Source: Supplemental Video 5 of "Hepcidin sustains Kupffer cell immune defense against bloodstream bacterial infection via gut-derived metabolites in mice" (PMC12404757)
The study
The authors infect wild-type mice and mice lacking hepcidin-1 (Hamp1–/–), the master regulator of systemic iron, with bacteria through the bloodstream. They use intravital confocal microscopy of the liver to study how Kupffer cells, the resident macrophages in the liver sinusoids, deal with the bacteria.

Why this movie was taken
It is part of the tests of intracellular bacterial killing, which depends partly on reactive oxygen species (ROS) made after phagocytosis. Mice received ROS-sensitive reporter E. coli. Left panel: Hamp1–/–; right panel: WT. Blue: Kupffer cells; red: E. coli; green: OxyBURST Green, the ROS reporter. Blue and red overlap would look magenta. The printed clock runs from 00:00:00 to 00:17:55, read as h:min:s, or about 4 s per distinct frame. No scale bar is visible; how the Kupffer cells were labelled and the exact time of injection are not given in the text available.

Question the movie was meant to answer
Does an ROS signal appear with E. coli in Kupffer cells, when and where, and how do the two genotypes compare?

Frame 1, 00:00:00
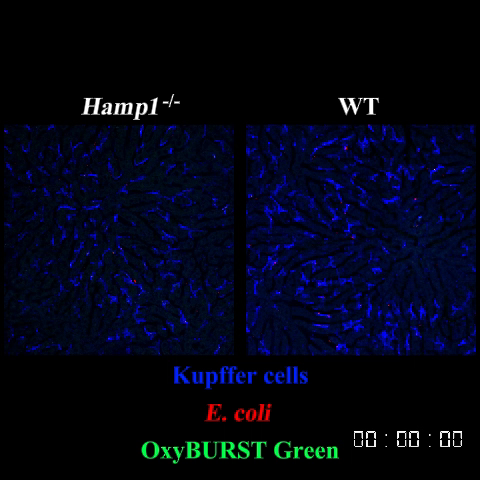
The liver filters blood-borne bacteria through its sinusoids, narrow capillaries running between plates of hepatocytes, whose faint background outlines the dark vessel channels converging probably on central veins. Kupffer cells sit in these channels, extending branched processes into the flow. In other work they catch passing bacteria within seconds to minutes, partly through complement receptors, then engulf them. NADPH oxidase can then load the phagosome with superoxide and derived oxidants. OxyBURST fluoresces once oxidised, so on *E. coli* it should report oxidants reaching the bacterium rather than capture itself.

The genetic test concerns iron. Hepcidin normally triggers loss of the iron exporter ferroportin; without it, macrophages tend to lose iron while plasma iron rises, which could alter oxidant production or killing.

Capture has already begun at clock zero: sparse *E. coli* puncta lie on or beside Kupffer cells in both livers, although overlap cannot separate surface binding from ingestion. Neither genotype shows a widespread OxyBURST response. A few pale puncta, clearest in WT, could be early oxidation or autofluorescence. WT Kupffer cells look denser and stouter here, but one field each, possibly covering different lobular zones, cannot establish a genotype effect. Unequal macrophage coverage will also affect any comparison of total signal.

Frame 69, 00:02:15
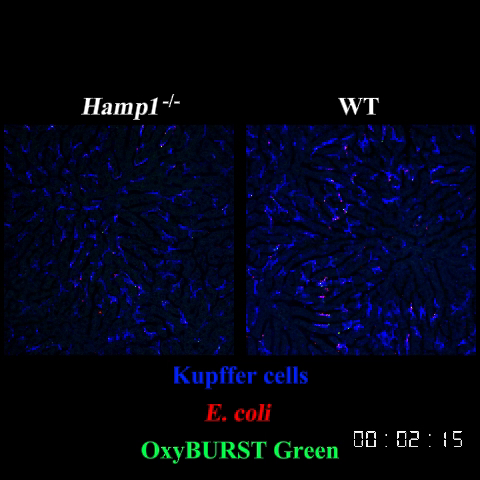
Kupffer cells in WT are catching *E. coli* from the flowing blood faster than their bacteria clear, so the load builds over two minutes. Many new puncta hold their place against the flow, as expected of firmly bound or engulfed bacteria. They gather repeatedly on certain macrophages, several to a cell, while the sparsely populated region around the probable central vein gains few. Those cells may simply lie upstream, meeting the blood first.

OxyBURST signal now follows in WT. From about 45 s to a minute, small pale or yellow-green puncta appear at some bacteria-bearing Kupffer cells, and several persist, which favours oxidation over the autofluorescence considered earlier. The signal stays punctate, fitting NADPH oxidase acting in individual phagosomes, though the enzyme and the compartment are inferred. Many bacteria remain unoxidised, perhaps recently caught or still outside.

*Hamp1*–/– Kupffer cells gain fewer bacteria and show only a few reporter-positive puncta. Fewer captured targets could explain that, so it does not yet show weaker oxidant production per bacterium.

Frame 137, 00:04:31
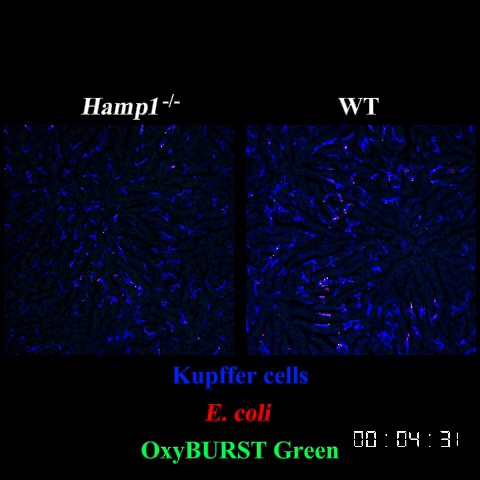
Kupffer cells in WT have moved from rapid capture to holding and processing what they caught. The bacterial clusters of the first two minutes stay on the same macrophages, and few lasting puncta are added. Isolated *E. coli* still appear briefly in sinusoids near the probable central vein without staying, so some bacteria remain in the blood; probably most of the inoculum has already been cleared.

OxyBURST signal builds slowly and unevenly on this retained load. In a few WT cells, bacterial puncta turn paler as reporter joins the *E. coli* and Kupffer cell signals, while neighbouring clusters remain largely unoxidised. Because these bacteria have been held for minutes, recent arrival no longer explains all the negatives; phagosomes probably close or assemble NADPH oxidase at different times.

*Hamp1*–/– Kupffer cells also hold scattered bacteria, with a few reporter-positive puncta. One conspicuous bacterium seen earlier is gone, through detachment, focus or degradation. Oxidation per bacterium still cannot be ranked between genotypes.

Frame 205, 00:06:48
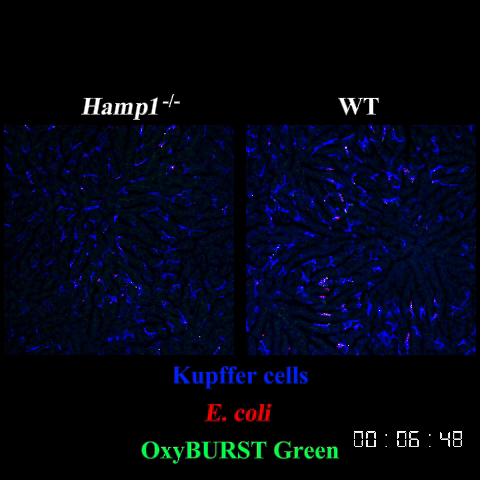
Kupffer cells are now mainly retaining their catch: in WT, the strings and clusters of *E. coli* stay on the same macrophages, and their number hardly changes. One bacterium shows what this anchoring provides. It appears at about 04:39 in a sinusoid near the probable central vein, away from any visible Kupffer cell, creeps a short way toward the vein, and stays until about 06:13 without detectable OxyBURST signal; by 06:21 it is gone. It probably stuck loosely to endothelium or stalled in slow flow before being released, though a focus shift could also remove it.

Oxidation remains local. Several WT clusters keep pale, reporter-bearing puncta, while neighbouring bacteria stay unoxidised. A punctum dominated by reporter, present for about five minutes, is lost by the end, so not every such signal can be assigned to a bacterium in a phagosome.

*Hamp1*–/– Kupffer cells also hold scattered bacteria and gain a few reporter-positive puncta. In both livers a faint thread-like signal in the reporter channel is also strengthening between hepatocytes, away from bacteria. Hepatocytes are probably taking up dye and excreting it into bile canaliculi, so not all reporter signal marks a phagosome.

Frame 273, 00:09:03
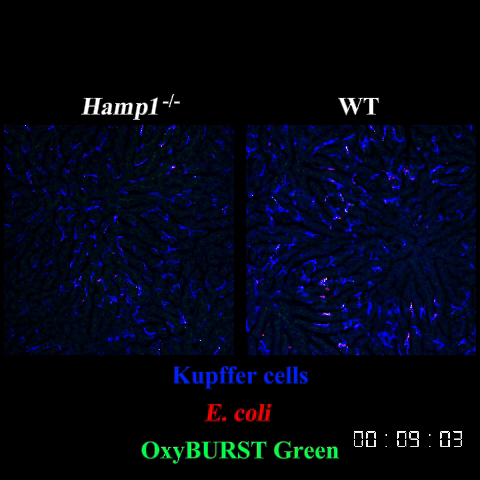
Kupffer cells in WT have reached a holding phase: the same macrophages keep nearly all their *E. coli* clusters in place for over two minutes, with no clear addition or large-scale release. Retained *E. coli* signal does not mean live bacteria, since a label can outlast killing, so this plateau says little about viability.

OxyBURST signal shows no clear net rise at the bacteria, although the thread-like signal between hepatocytes keeps strengthening in both livers. Pale puncta persist within several loaded WT clusters beside bacteria that remain unoxidised. A reporter-bearing spot at the edge of one loaded cell fades by about 08:00, while that cell keeps its bacteria. Since oxidation of this type of dye is essentially irreversible, the loss more likely reflects movement out of focus, bleaching, probe leakage or possibly acid dimming than reversal of the oxidation.

*Hamp1*–/– Kupffer cells also hold their sparser catch, including one persistent bright punctum, without a delayed oxidative surge. A late burst therefore has not closed the gap, but unequal bacterial load still prevents ranking oxidation per bacterium.

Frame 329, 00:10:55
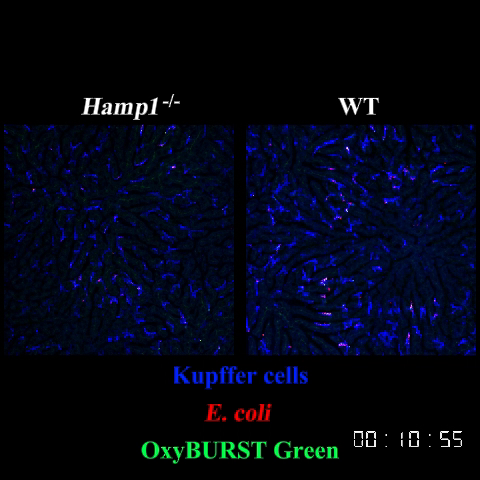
Kupffer cells in WT remain in the holding phase: the same macrophages keep their strings of *E. coli* for nearly two more minutes, without clear release or spread to neighbours. Such stable attachment makes engulfment increasingly likely for many of these bacteria, although surface-bound ones cannot be excluded. OxyBURST shows no new wave there. One or two WT sites turn less pale while keeping their *E. coli* signal, a change too small to show that oxidant production has stopped, because this reporter accumulates oxidation and can also bleach or leak.

A *Hamp1*–/– Kupffer cell gives the clearest capture-to-oxidation sequence. *E. coli* signal appears at 09:47 on a small peripheral macrophage that had none. It carries little reporter at first, turns pale by 09:55, approaches its peak reporter level by about 10:13, and stays. This probably shows fresh capture followed within seconds by oxidants, although a bacterium already being oxidised could instead have shifted into focus. Macrophages lacking hepcidin can therefore oxidise a target quickly, although the catch stays sparse, a few other small puncta fade, and no wider surge follows.

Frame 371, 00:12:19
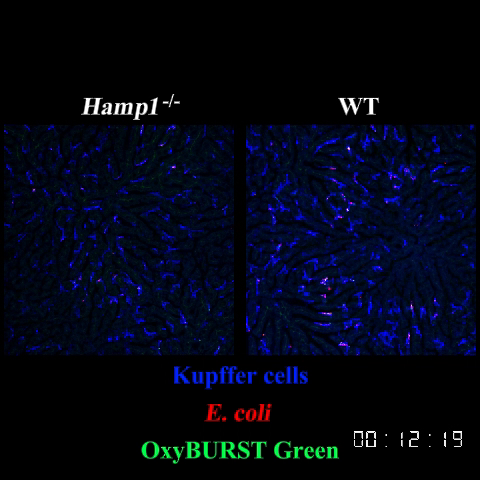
Kupffer cells in WT stay in the holding phase: over these 84 seconds the same macrophages keep their *E. coli* strings, with no clear capture, release or new wave of OxyBURST signal. Oxidised and unoxidised bacteria still lie close together. Pale, reporter-bearing puncta persist in loaded cells, and any further fading is too small to strengthen the earlier hint of signal loss.

One *E. coli* spot beside a loaded WT macrophage stays in place throughout, with little Kupffer cell or OxyBURST signal of its own. It could be bound to endothelium, held by an unlabelled phagocyte, or attached to a Kupffer cell process that is thin or out of the plane. Stable retention therefore does not by itself prove uptake by a Kupffer cell.

*Hamp1*–/– Kupffer cells likewise keep their few bright bacteria without a delayed oxidative response, so the comparison still rests mainly on unequal bacterial load.

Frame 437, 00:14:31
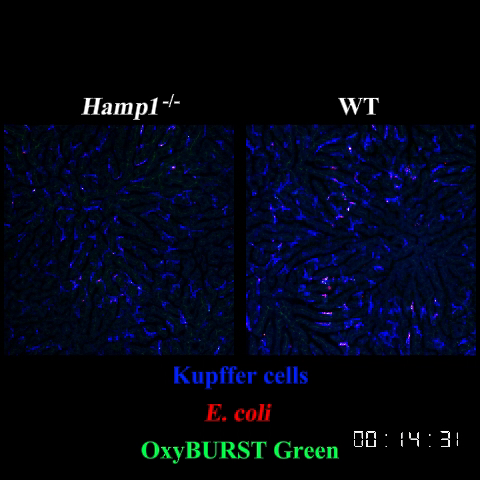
Kupffer cells in WT are still holding their catch after more than ten minutes: the same macrophages keep their *E. coli* strings, and pale OxyBURST-bearing puncta persist beside unoxidised bacteria. A few faint, isolated *E. coli* puncta weaken or vanish while the large clusters stay, through detachment, label loss or a focus shift; the tissue slides slightly around 13:35, so focus is a real possibility. The *E. coli* spot beside the loaded macrophage remains in place without clear reporter signal, as expected if it has not entered an oxidising phagosome.

*Hamp1*–/– Kupffer cells show more telling change. An *E. coli* punctum appears at 12:39 against the side of a macrophage near the field edge, with little Kupffer cell signal of its own, and by about 13:50 lies over that cell. Binding at the surface and then uptake would explain this. It gains only weak reporter signal by the end, unlike the bacterium on the other peripheral macrophage, which had oxidised within about half a minute and now looks paler still. A pale punctum on another cell also strengthens. Cells lacking hepcidin thus oxidise some targets quickly and others slowly or hardly at all, as WT cells do.

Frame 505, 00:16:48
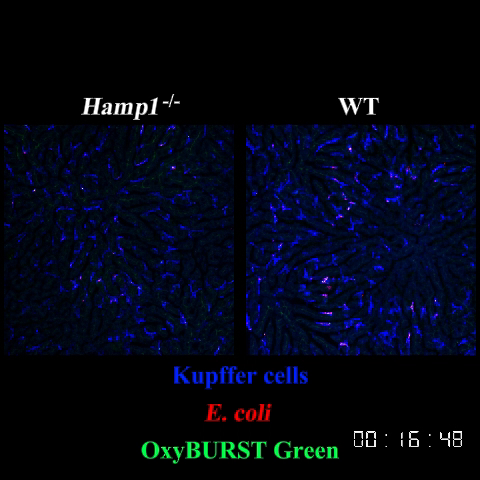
Kupffer cells in WT keep holding their catch, with no clear capture, release or spread of the *E. coli* clusters over these 137 seconds. Blood still carries a few bacteria past them: at about 15:21 *E. coli* signal lies strung along a sinusoid near the probable central vein, and it is gone in the next image, so it passed without being caught there. Oxidation shows no new wave. In one loaded group a pale punctum loses some of its OxyBURST contribution while *E. coli* signal remains, adding modest support to the earlier hint that reporter can fade before the bacterial label. Bleaching, leakage or a small focus shift would explain this, so it need not mean that NADPH oxidase has shut down. The *E. coli* spot beside the loaded macrophage is still anchored without clear reporter signal.

*Hamp1*–/– Kupffer cells retain several pale puncta, and one of them brightens further until about 16:00, partly because the cell itself comes into better focus. A few other puncta in this liver look weaker by the end. Nearly 17 minutes in, neither genotype has mounted a delayed, field-wide burst.

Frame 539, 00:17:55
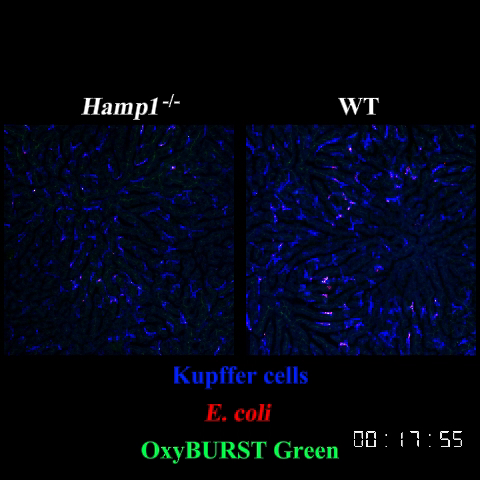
Kupffer cells in WT can still gain bacteria nearly 18 minutes in. One *E. coli*, held for several minutes at the edge of a Kupffer cell beside a sinusoid, stays until 17:21 and is gone at about 17:29. In that same image another punctum has appeared at the rim of a Kupffer cell nearer the probable central vein, where it stays to the end. This could be one bacterium released and recaught downstream, but no transit is visible, so separate events or a focus shift remain possible. The new punctum shows no clear OxyBURST signal in its first 20 seconds or so, compatible with binding before oxidation. The first one also carried little reporter despite its long hold, so it may never have been engulfed.

The older WT clusters and the *Hamp1*–/– catch otherwise hold, without a late burst. Overall, OxyBURST appears early, locally and unevenly at Kupffer cells carrying *E. coli*, at more sites in WT because more bacteria are held there. *Hamp1*–/– cells show it too, at a roughly similar share of their sparser catch, so this pair of fields gives no sign that each captured bacterium is oxidised less. Killing itself is unresolved here.

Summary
Kupffer cells sit in the liver sinusoids and strip bacteria from passing blood. At 00:00:00 both livers hold few *E. coli*. WT Kupffer cells gain bacteria quickly over the first two to three minutes, more than doubling their resolvable puncta, and certain macrophages come to carry strings of them, while the probable central-vein region stays sparse. OxyBURST signal appears at some of these bacteria from about 45 s to a minute, which suggests oxidants, probably from NADPH oxidase, acting in individual phagosomes. The cells then mainly hold their catch. Reporter-positive sites turn over: about half of those in WT at 04:31 are clearly weaker by 10:55, some with *E. coli* signal retained, but a similar number of other sites have appeared or brightened. *Hamp1*–/– Kupffer cells hold a sparser catch with scattered reporter-positive puncta, many early and a few late. One bacterium that appears on a *Hamp1*–/– cell at 09:47 turns reporter-positive within about half a minute; another, at 12:39, gains only weak signal. A faint, thread-like reporter-channel signal also grows between hepatocytes in both livers from the first few minutes. Bacterial killing itself is not visible.

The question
The movie answers this partly. OxyBURST signal does appear with *E. coli* at Kupffer cells in both genotypes, as small pale puncta where reporter, bacterial and macrophage signals coincide. In WT it begins within the first minute or so, builds for three to six minutes, and then stays at a roughly steady number of sites. *Hamp1*–/– cells show fewer positive sites, rising slowly without a late surge. WT has more sites mainly because it holds about 2.4 times as many *E. coli* puncta, in a field with about twice the labelled Kupffer cell area. The share of bacteria carrying reporter is similar, roughly a third to a half in each liver from 04:31 on, so this pair of fields gives no sign of weaker oxidation per captured bacterium in *Hamp1*–/–. One field per genotype, with clustered bacteria and a few pale spots present from the start, cannot establish equality, or prove that each signal is inside a phagosome.

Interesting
1. A thread-like reporter-channel network emerges between hepatocytes in both livers, faint by 04:31 and clear by about 09:00. Hepatocytes may be excreting freed or circulating dye into bile canaliculi. In other work, hepatocytes quickly take up and expel the related dye dichlorofluorescein, and its carboxy form leaves them partly through Mrp2 (PMC8147027). The network is clear; its identity is a guess. Test with a canalicular marker, unlabelled bacteria and blockade of Mrp2.

2. Bacteria differ in oxidation for minutes, on the same WT macrophage and between two late arrivals in *Hamp1*–/–. Phagosomes may mature independently, or some bacteria may remain outside. I am confident of the unevenness but not its cause. Test with an antibody that reaches only external bacteria, plus NADPH oxidase-deficient mice.

3. WT bacteria concentrate on particular Kupffer cells. These cells may lie upstream, or capture better. The clustering is clear, but zonation is tentative. Test by mapping flow and portal and central markers across many fields, counting bacteria per macrophage.

